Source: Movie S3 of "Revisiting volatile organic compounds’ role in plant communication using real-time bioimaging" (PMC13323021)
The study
The authors grow Arabidopsis in a Petri dish divided by a porous barrier that lets air through. Insects are put with the "Emitter" plants on one side; undamaged "Receiver" plants on the other side are imaged by time-lapse. All plants are Col-0 background, which makes no detectable green leaf volatiles.

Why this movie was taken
It shows a Receiver rosette carrying YFP driven by the promoter of VSP1, an insect-stress marker gene. The wild-type Emitters, not in view, are given two oriental armyworm larvae (Mythimna separata), a generalist feeder. The first frame was recorded before the armyworms were added. Single panel, whole plant, wide-field stereomicroscope; YFP in false colour (dark purple appears low, orange to white high; no colour key is shown). Pixels outside the plant were masked using chlorophyll autofluorescence, and images are stitched from tiles, so straight edges may be seams. 14 frames; the frame interval is not stated for this movie and no clock is printed. Scale bar 5 mm.

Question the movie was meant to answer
Does VSP1 reporter fluorescence in the Receiver change over time, and if so when and where in the plant?

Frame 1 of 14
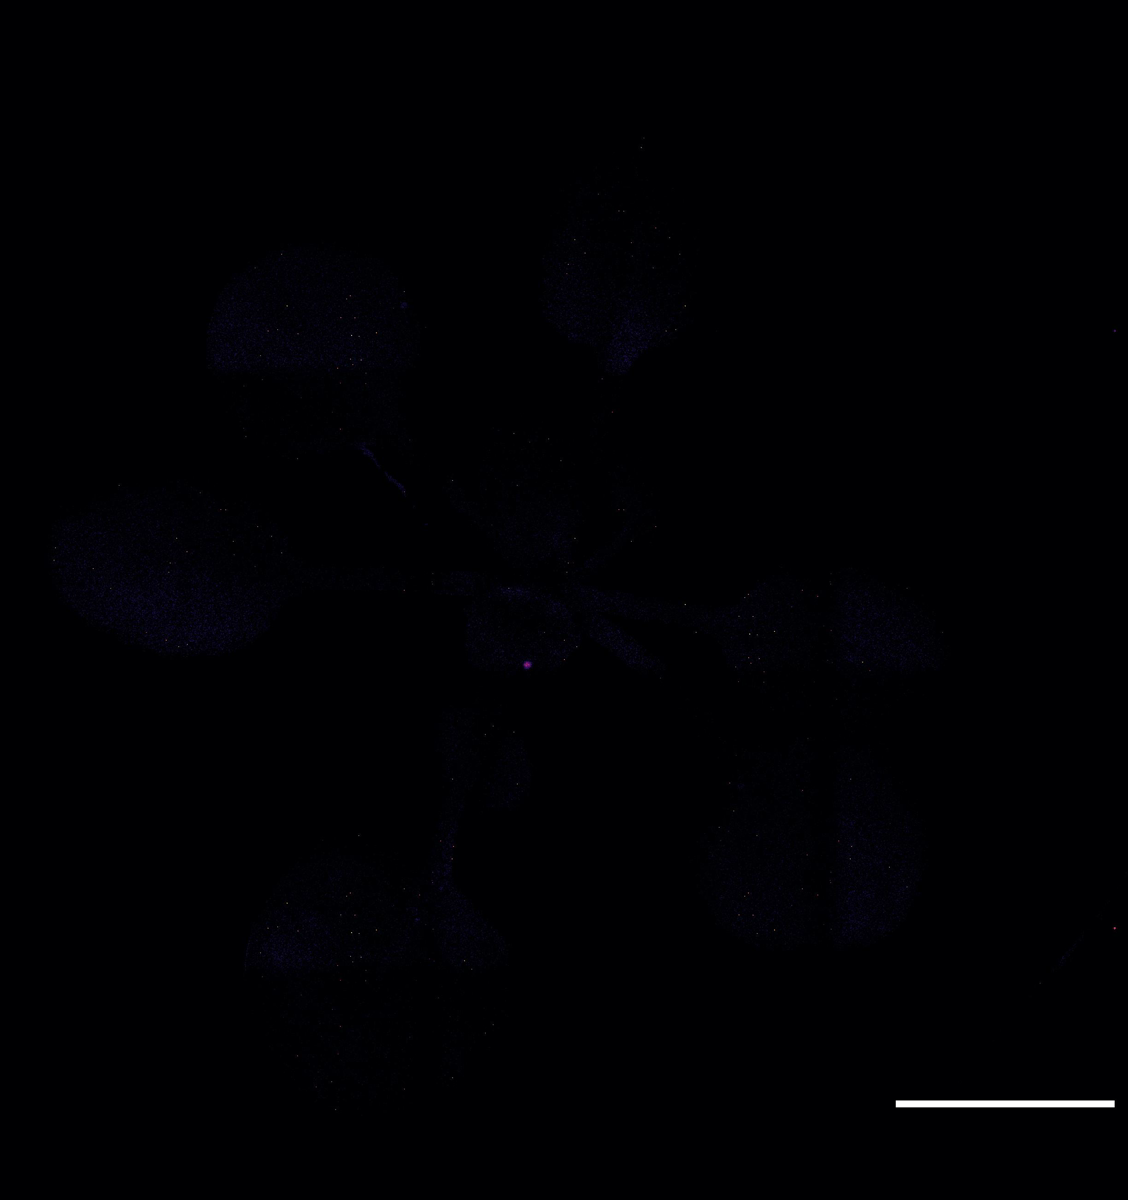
The plant is an undamaged Arabidopsis Receiver rosette: expanded leaf blades on petioles radiate from a shoot apex surrounded by younger leaves. Its cells carry YFP under the VSP1 promoter. From other work, VSP1 is a jasmonate-responsive gene: wounding or chewing raises jasmonoyl-isoleucine, its receptor COI1 directs the destruction of JAZ repressors, and freed MYC transcription factors switch on the promoter. YFP must then be made and mature, so fluorescence should lag behind signalling and report accumulated output.

The armyworms will be placed with Emitter plants across an air-permeable barrier, so any cue that reaches this rosette from them should travel mainly through the air. Because Col-0 makes no detectable green leaf volatiles, the test is whether feeding on such Emitters activates VSP1 here without those classic wound signals, or whether the promoter stays quiet.

Before the larvae are added, the rosette is in a low, resting state: blades, petioles and central leaves are almost invisible as recorded and emerge only after strong brightening. Most of that faint signal may be basal VSP1 activity, residual autofluorescence or background, and its abrupt straight steps across several blades follow tile seams. Two small patches beside the apex, at the base of a young leaf, are about twice as bright as that leaf's centre and lie away from any seam, so these cells may already have a little VSP1 output. The single bright speck on the same leaf is too isolated to read as induction.

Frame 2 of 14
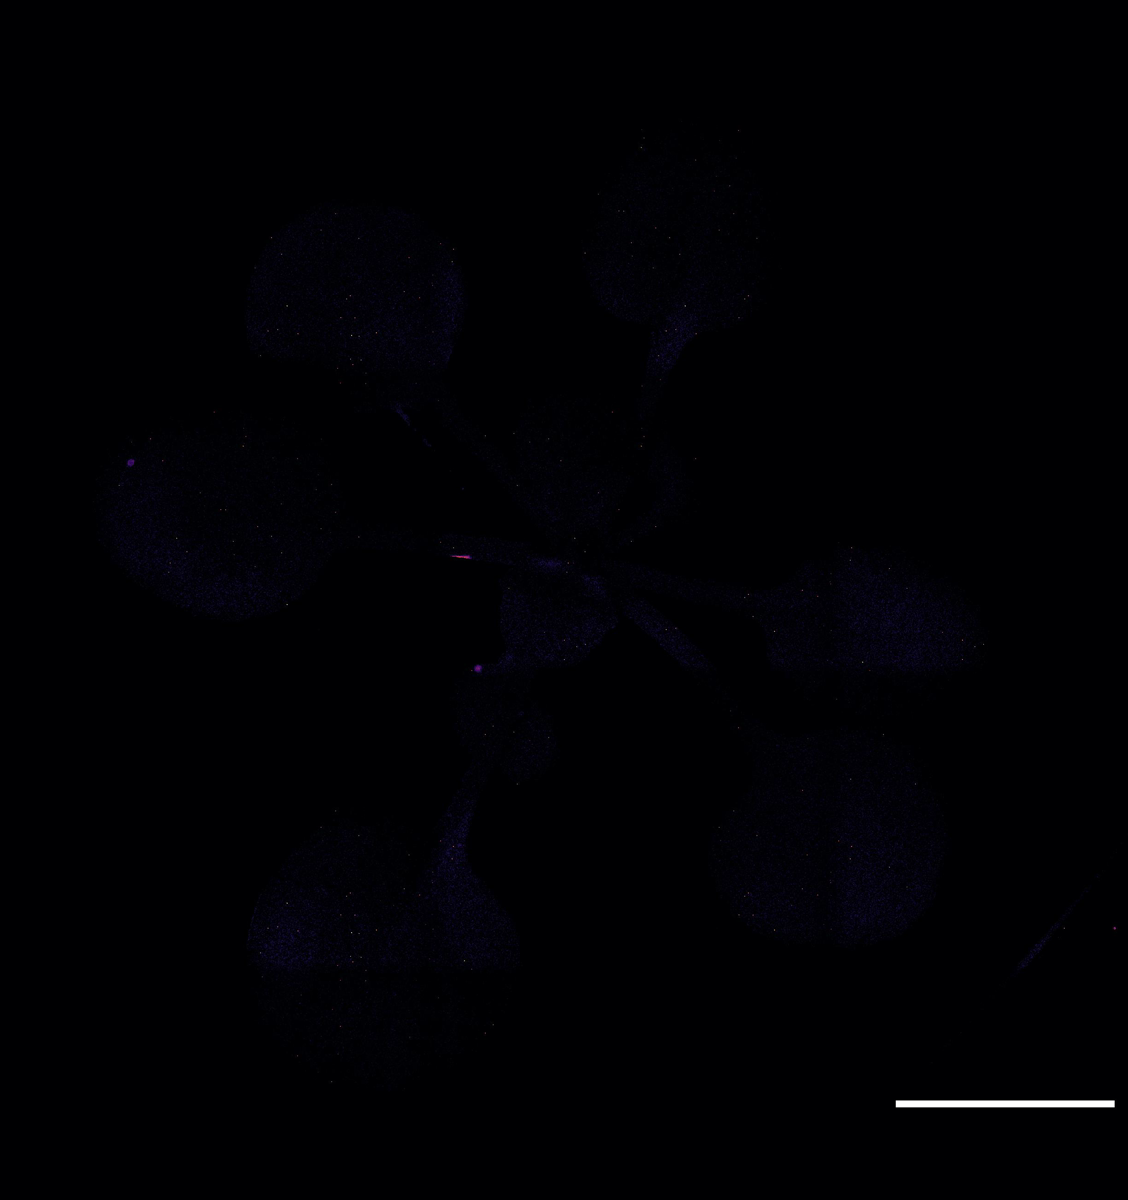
The Receiver still shows no clear new VSP1 response: its blades, petioles and young central leaves remain barely detectable as recorded, and the slightly clearer brightened view shows no blade or vein network breaking away from the resting level. The two faint patches beside the apex have moved with their leaf and stand out only marginally more than before, so they belong to the tissue and are probably low activity that began before any insect. Since the larvae went in after the first frame, this is probably early exposure. Even if an airborne cue had already arrived, YFP would have to be made and matured before fluorescence rose; in another jasmonate-responsive YFP line, methyl jasmonate made no difference at 1 h and raised the signal 1.5-fold at 2 h (PMC6897264). A dark rosette therefore cannot yet separate no perception from a response still in its lag.

The whole rosette has shifted and turned slightly, probably from handling the dish. The brighter parts of the blades now fall on different tissue but still follow the tiles, supporting uneven illumination over local induction. The bright speck did not move with the young leaf, so it is probably debris. A new speck on one blade and a thin streak on its petiole are equally isolated and would need to persist or spread to suggest expression.

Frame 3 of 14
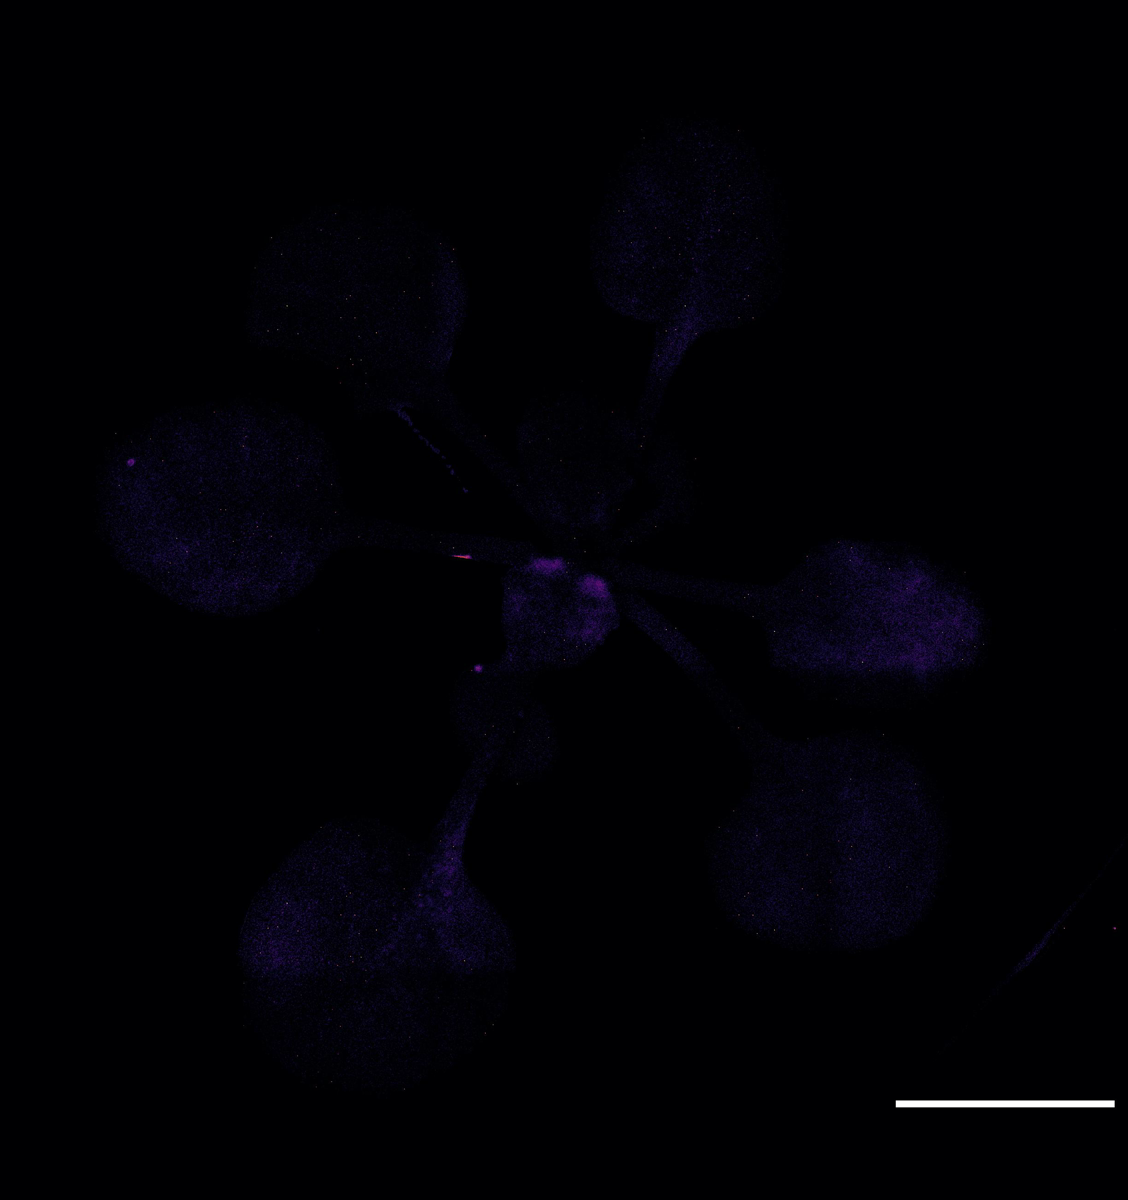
The rosette now shows its first convincing rise in VSP1 reporter signal, and it is strongest locally. The two faint patches beside the shoot apex, at the base of a young leaf, brighten three- to fivefold in one step while that leaf's centre rises about two and a half times, so cells that already had a little signal respond first. The outer half of one expanded blade brightens in blotches, and the blade-petiole junction of an older leaf rises more weakly. Three other blades rise slightly and evenly and one not at all. Seams still cut across the first-responding blade and the older leaf, but the apex patches and the blotches do not follow them, so brighter illumination alone is a poor explanation.

YFP has probably begun accumulating where cells are most jasmonate-responsive. Because the apex pair was faintly present before insects were added, part of its signal may be developmental, and handling or daily rhythm could also contribute: many jasmonate response genes are under clock control (PMC6724144). This movie alone cannot assign the cause to the Emitters. The isolated specks stay fixed without spreading, as expected of debris.

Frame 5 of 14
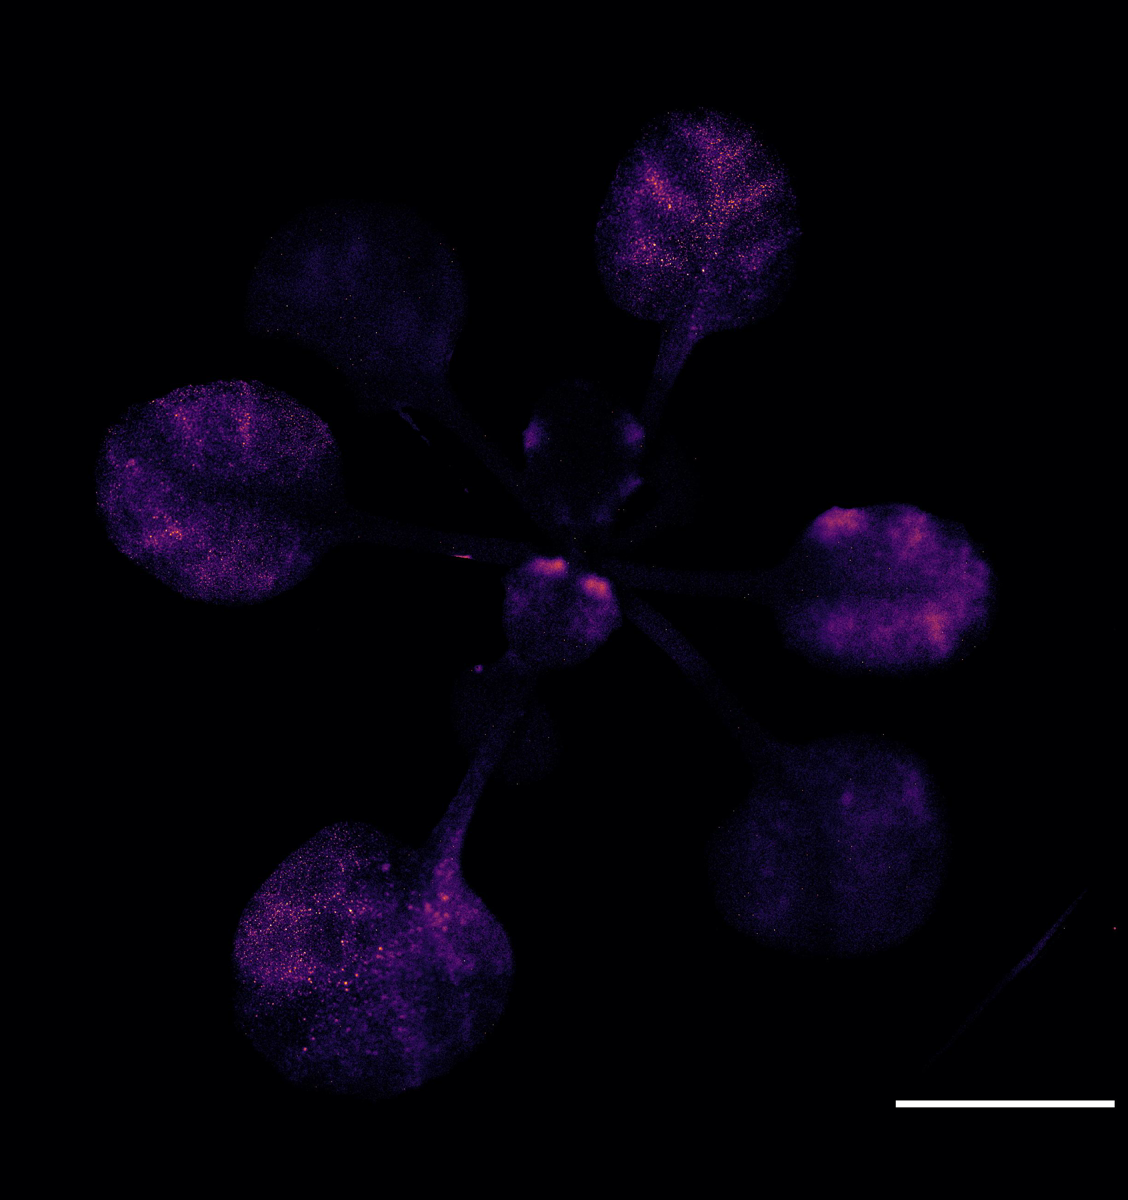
The Receiver has moved from a local to a multi-leaf VSP1 response. YFP climbs through both steps of this interval: the paired patches beside the apex intensify, the expanded blade that brightened first now carries strong marginal and distal patches, and three other expanded blades light up. Two blades lag: they too rise two- to threefold, but from so low a level that they show only faint blotches, so tissues differ in exposure or competence.

A second young leaf switches on at discrete points along its margin, probably at teeth or hydathodes, while its centre stays near the starting level. Some older blades are finely speckled, suggesting single cells or small groups differ in output, while two responding blades stay dim along the midrib.

Separate leaves rise together with no front advancing along their mostly dim petioles. That fits a cue reaching each blade directly, but a fast vascular signal ahead of slow YFP build-up would look similar. The scale of the rise makes uneven illumination untenable, although the Emitter link still needs undamaged-Emitter controls.

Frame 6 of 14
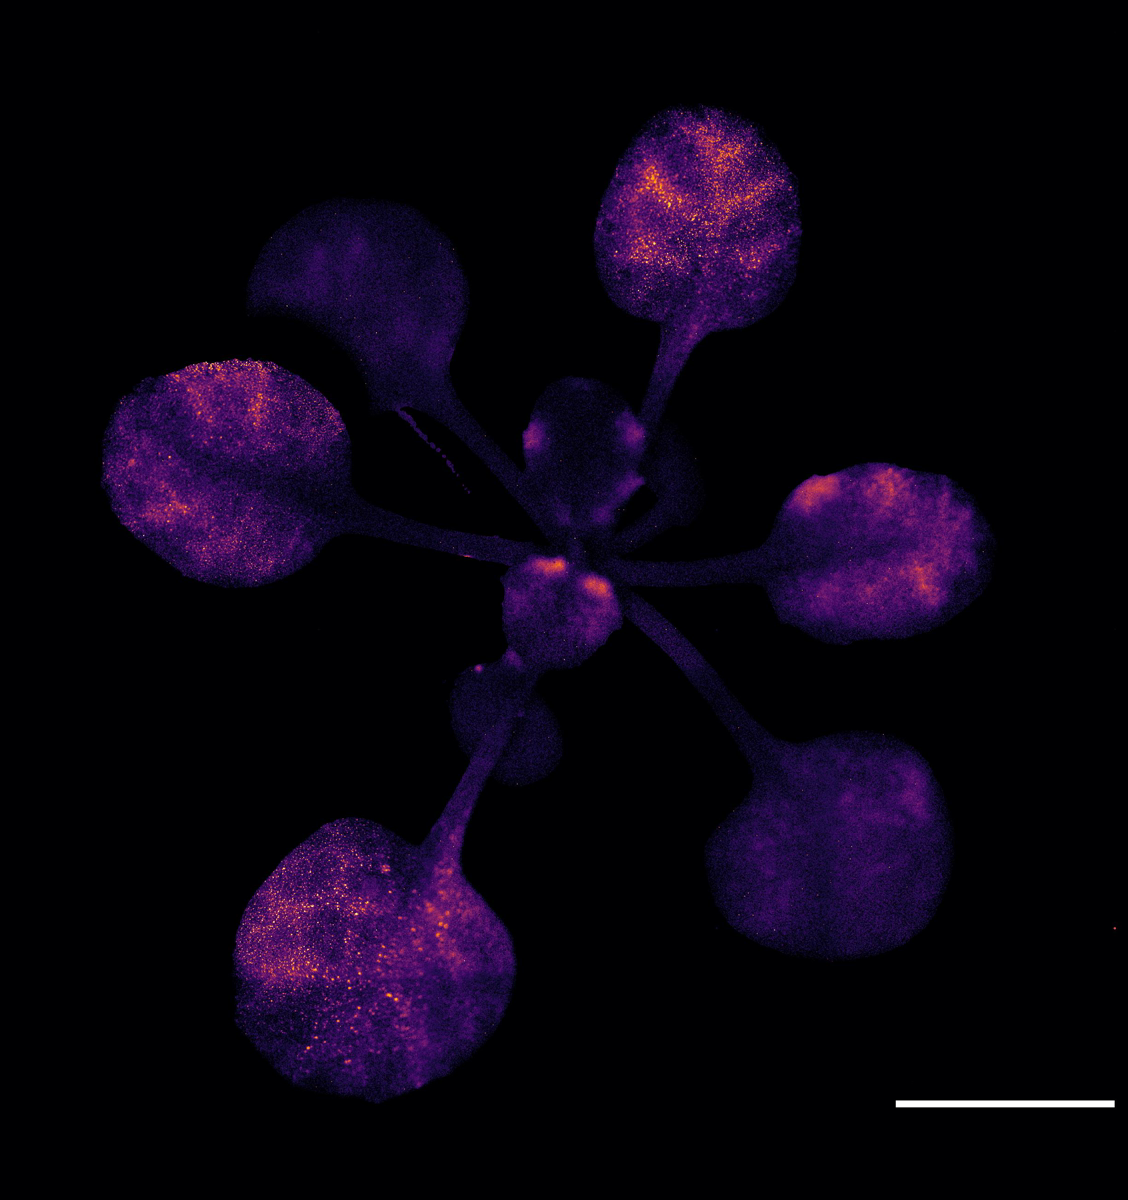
The responding leaves keep adding YFP within the domains they had already set up, but part of this jump is shared by tissue that never responded. The blotches in the strongest expanded blades mostly hold their pattern and intensify, as do the paired patches beside the apex and the marginal spots of the other young leaf. In the oldest-looking speckled blade, about twice as many discrete points stand out, so single cells or small groups still differ in output. Because YFP is stable, this could reflect continued transcription or maturation of protein already made.

The two lagging blades, the petioles, the small basal leaves, probably cotyledons, and the dark centre of the marginally spotted young leaf all rise by a similar small amount in this one step. Such an even lift in such different tissues is more likely a raised baseline than VSP1 activity spreading through the shoot. Beyond that lift, the branched-pattern blade gains most and the blade that responded first gains little on average, though its patches still brighten.

Two opposite leaves have swung on their petioles while the others barely move, probably through growth or daily leaf movement. Their blades may be tilted differently, so the dimmer tip of the first-responding blade need not mean the promoter is shutting off.

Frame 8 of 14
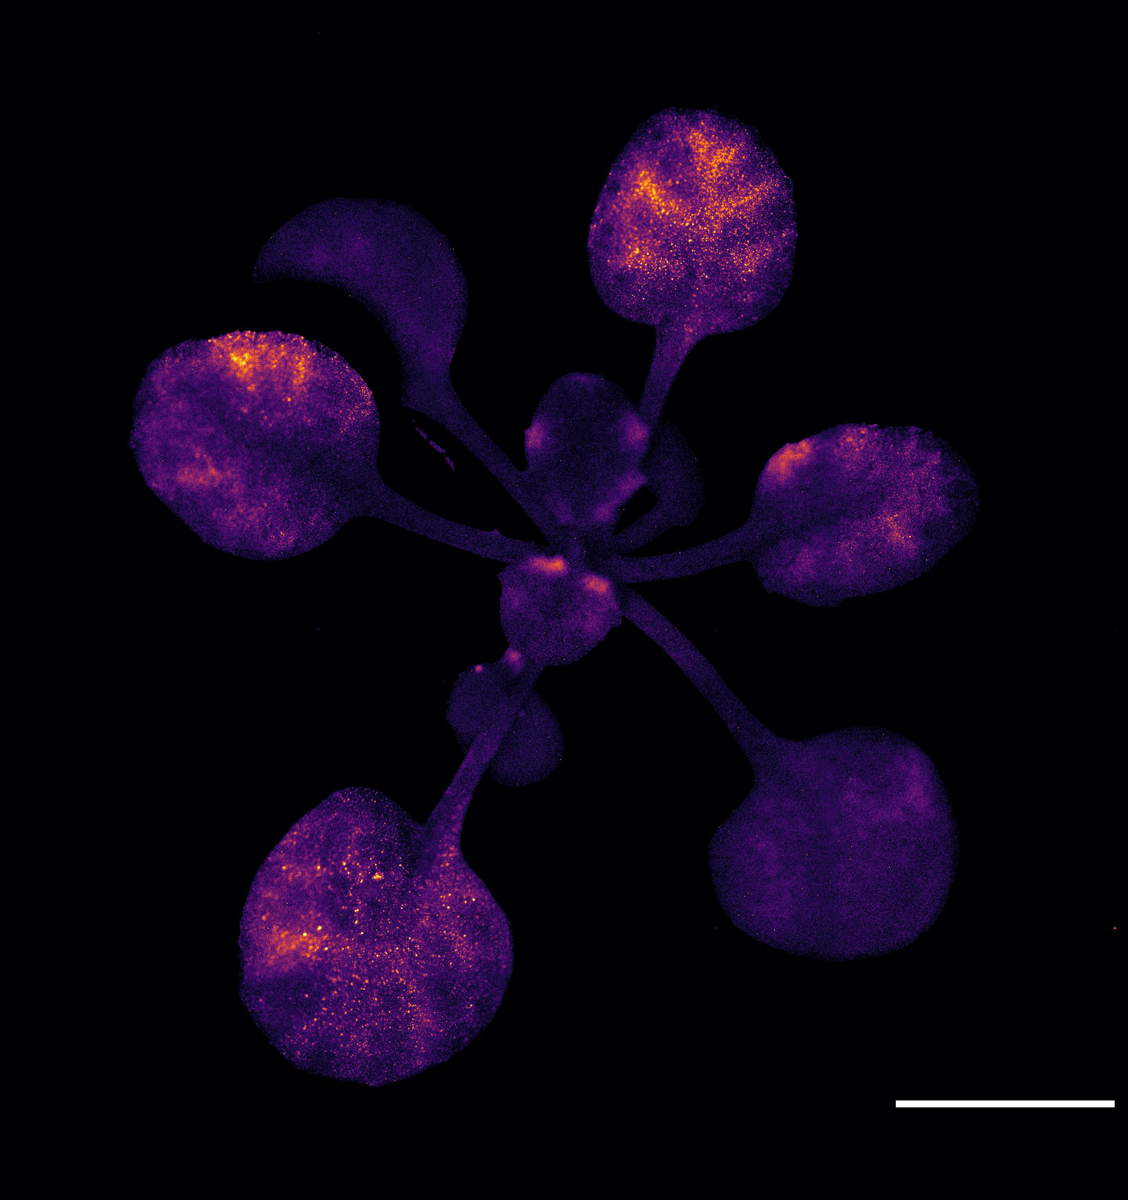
The Receiver's VSP1 response is no longer rising everywhere; leaves and regions within them now diverge. The branched-pattern blade rises through both steps, by about a quarter. The expanded blade beside the lagging older leaf rises on average by a similar fraction, and its marginal patch gains most of any spot. That margin is swinging across a tile seam into a brighter tile, however, so part of its gain is probably illumination, while the opposite half of the blade barely changes. The blade that responded first and the paired apex patches level off or dim a little. The large speckled blade strengthens one patch, itself bounded by a seam, while its area near the petiole fades slightly.

YFP is usually stable, so these local dips need not mean the promoter is shutting off. The two opposite blades keep swinging on their petioles and probably tilt, changing focus and viewing angle. The moving blade also probably shades its neighbour, whose crescent shape is not tissue loss.

Petioles, basal leaves and the two lagging blades rise slightly and evenly, and one lagging blade loses contrast in its faint blotch. That favours a raised baseline at least as much as spreading VSP1 induction.

